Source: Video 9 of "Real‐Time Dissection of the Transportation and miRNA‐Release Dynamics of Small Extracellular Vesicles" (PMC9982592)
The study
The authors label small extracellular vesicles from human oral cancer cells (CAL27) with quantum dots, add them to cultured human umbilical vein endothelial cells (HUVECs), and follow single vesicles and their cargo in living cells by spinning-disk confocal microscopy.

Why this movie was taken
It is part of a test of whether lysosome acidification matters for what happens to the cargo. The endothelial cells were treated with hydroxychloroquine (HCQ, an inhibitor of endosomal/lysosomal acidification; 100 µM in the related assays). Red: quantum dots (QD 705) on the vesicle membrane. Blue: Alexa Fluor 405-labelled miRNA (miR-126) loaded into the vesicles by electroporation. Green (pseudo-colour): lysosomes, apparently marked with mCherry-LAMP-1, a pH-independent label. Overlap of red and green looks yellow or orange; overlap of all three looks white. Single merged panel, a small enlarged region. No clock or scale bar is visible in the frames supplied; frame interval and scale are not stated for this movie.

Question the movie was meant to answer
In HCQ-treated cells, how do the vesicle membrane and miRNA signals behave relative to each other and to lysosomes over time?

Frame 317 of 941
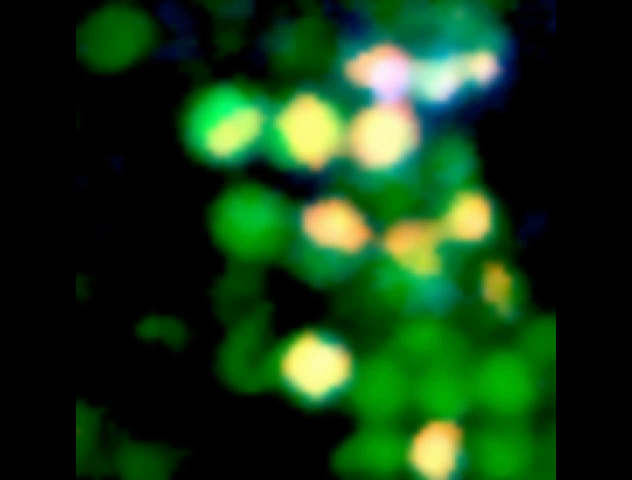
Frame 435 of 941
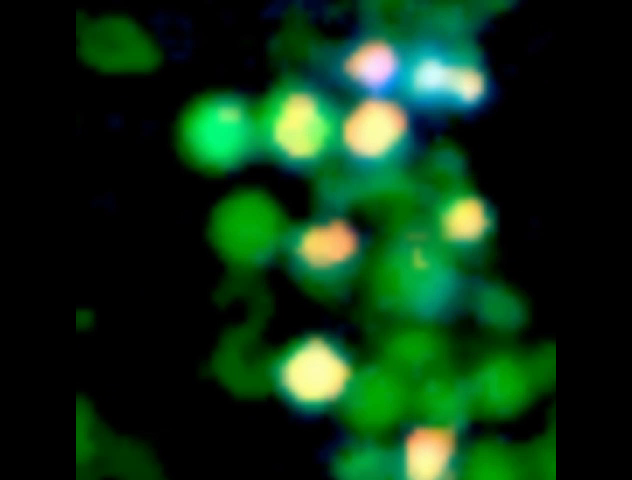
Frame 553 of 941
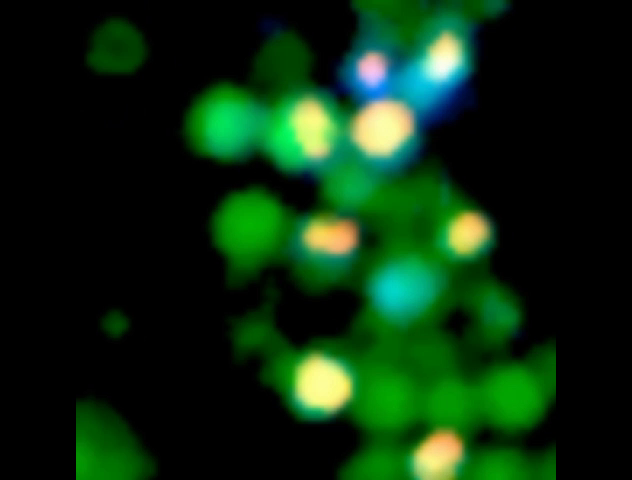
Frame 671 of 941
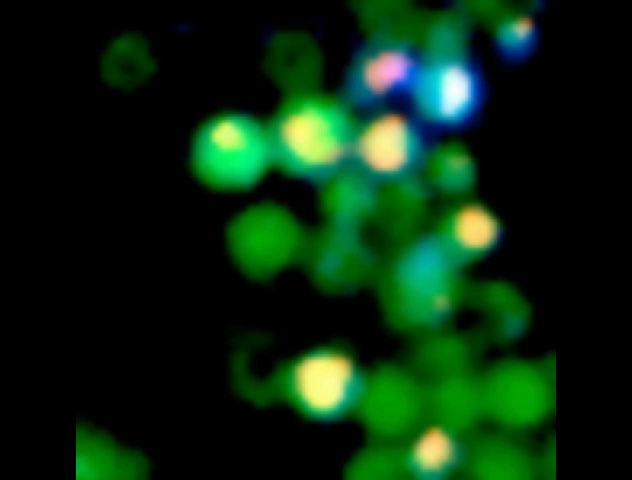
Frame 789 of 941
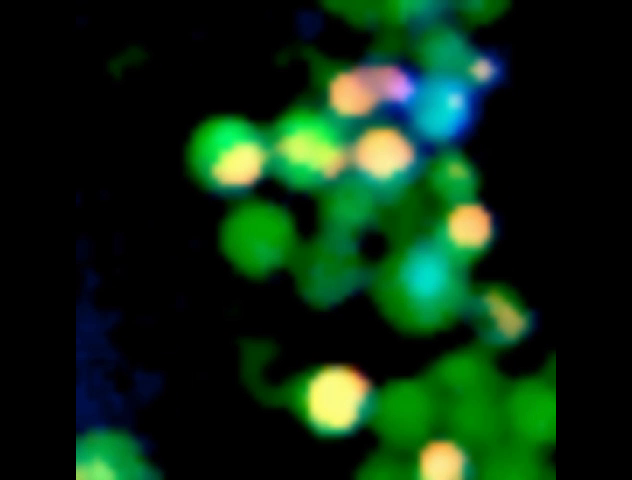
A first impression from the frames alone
Vesicle membrane condenses into a one-sided, sharply bounded clump that turns within a miRNA-bearing lysosome. Seen: quantum-dot signal nearly fills these LAMP-1 bodies early, then becomes a patch covering part or half of each lumen (317, 377, 671-699, 779-941), while LAMP-1 outlines stay round. In the outermost lysosome it vanishes around 511-591, returns, and changes pole between 671 and 699. miRNA spreads more widely in the lumen but is strongest at the clump. Inference: membrane or quantum dots may aggregate into a separate phase in an undigested, fluid-filled lumen, possibly a phospholipid whorl, and may tumble or be tethered to the wall. Cationic amphiphilic drugs such as chloroquine are known to cause lysosomal phospholipid storage, which would fit. The background does not predict this partition. Display thresholding exaggerates the sharp edge, and dimming or focus loss may add to the apparent shrinkage.

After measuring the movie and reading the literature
Vesicle label gathers at one lysosome side
In one lysosome followed closely in this movie, the label of swallowed vesicles sits in a patch on one side that changes position, but its shrinking, vanishing and sharp edge cannot be trusted, its cause is untested, and a similar patch was measured in one lysosome of a movie not described as drug-treated.

The deciding tests cannot be run here: there are no raw channels, z-stack, quantum-dot-only control or electron microscopy. What follows is about position in processed pixels, not composition.

A lysosome that has taken up many labelled vesicles need not be evenly filled. Of four loaded lysosomes measured, one (L1, the end of the chain) is clearly one-sided: from frame 600 its median red offset is 0.34 of the radius. L2, the neighbour named in the finding, is at 0.20, no different from L3 at 0.19; the isolated lower body is at 0.09. In L1 the patch moves smoothly up (667-675), down (683-727), up (735-751) and down until 919, without following L1's velocity. Pole changes were listed for L1 only. Weak negative correlations with L2 and L3, and weak early x-correlations, mean shared shifts are unlikely late but not excluded early.

The 'condensation' is not established. At first 71% of L1's red pixels are clipped, and none by frame 301, while the field dims. Bleaching alone fails too, since L1 red later rises without green. The 'vanishing' is misleading: Fig. 7f, at 0.858 s per frame, still shows L1 quantum dots at about frame 572, where the movie shows none. L1's green and blue also dip then; defocus is my inference.

The drug explanation is not supported. In Video S8, not described as HCQ-treated, the one lysosome measured goes from about 0.76 to 0.38 red area, with a patch 0.4-0.5 radius off-centre that moves. These values are approximate because the mask was capped. Video S7 agrees by eye only. Frequency with and without drug was not counted, so an HCQ effect is not excluded; HCQ-associated lipid bodies exist in patients. Persistent quantum dots in lysosomes are known.

miRNA usually shifts with red, but much of the pixel overlap is static (0.63 against a null of 0.47-0.52). In 16 dim frames with red up, correlation falls to 0.17 and the blue centroid does not cross the centre. This hint of uncoupling comes from one lysosome and about two episodes, with bleed-through untested.

The paper shows this field in Fig. 7f and a comparable pattern in Fig. S9c, without comment on position in the passages read. I judge it most likely an uneven load that shifts, at about 50%, exaggerated by display; a rolling lysosome and a focus effect remain open.

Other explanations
1. Display or focus effect on an evenly filled lysosome, about 18%. For: saturation, black floor, flicker, L1 dip. Against: the lower body stays centred (0.09) and late L1 pole changes are not shared in sign. That a floor shrinks a symmetric disc centrally is reasoning; I did not simulate it, and a focus gradient was not tested.
2. Rolling of the whole lysosome, or a small docked organelle in projection, about 12%. For: single plane, crowded field. Against: the patch stays inside the L1 disc. Not excluded.
3. QD aggregate detached from membrane, about 10%. For: QDs outlast receptor in lysosomes (PMC5546484); blue hardly follows red in up frames. Against: red and blue offsets usually correlate. No QD-only control.
4. HCQ phospholipid whorl or separate phase, about 5%. For: HCQ-associated zebra bodies in patients (PMC8178476). Against: similar patch in 1 of 1 measured lysosome of S8; no lipid or EM data. One non-HCQ lysosome does not exclude an HCQ effect on frequency, which was not counted.
5. Channel lag or misregistration, about 3%: no late support, weak early x-correlations.

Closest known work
Nearest: the source, PMC9982592 (passages and figures opened): same field in Fig. 7f and similar distribution in Fig. S9c. PMC5546484 (passages opened): QD-EGF reaches lysosomes and QD fluorescence is still there after 24 h while receptor degradation is delayed, not blocked; passages read describe no one-sided moving patch and no EVs. PMC8178476 (passages opened): HCQ-associated zebra bodies in kidney biopsies, endothelial cells in a minority of 5 patients; chronic dosing, no EVs, no live imaging. Abstracts only: PMC8657686 (amiodarone phospholipidosis and EV release), PMC7994380 (EV uptake and content delivery), PMC8999546 (QDs cluster and associate with endosomes). Left as new: only a measurement of patch position in one HCQ and one non-HCQ lysosome, not a mechanism.

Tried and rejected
Velocity-dependent lag and shared drift: not supported for late frames, weak early x-correlations remain. Spliced or interpolated frames: not supported, timestamps fit 0.858 s per frame. HCQ-specific clump: not supported, S8 shows one. True QD loss at 511-591: rejected by Fig. 7f. miRNA always strongest at the clump: not supported in up frames. Lower-lysosome track failed, reseeded. S6 not comparable. Not run: disc-threshold simulation, crosstalk test, pole-change count in L2, L3 and lower body, null for L1-L2/L3 offset correlations. Eight of ten searches used; no matching title or abstract returned.

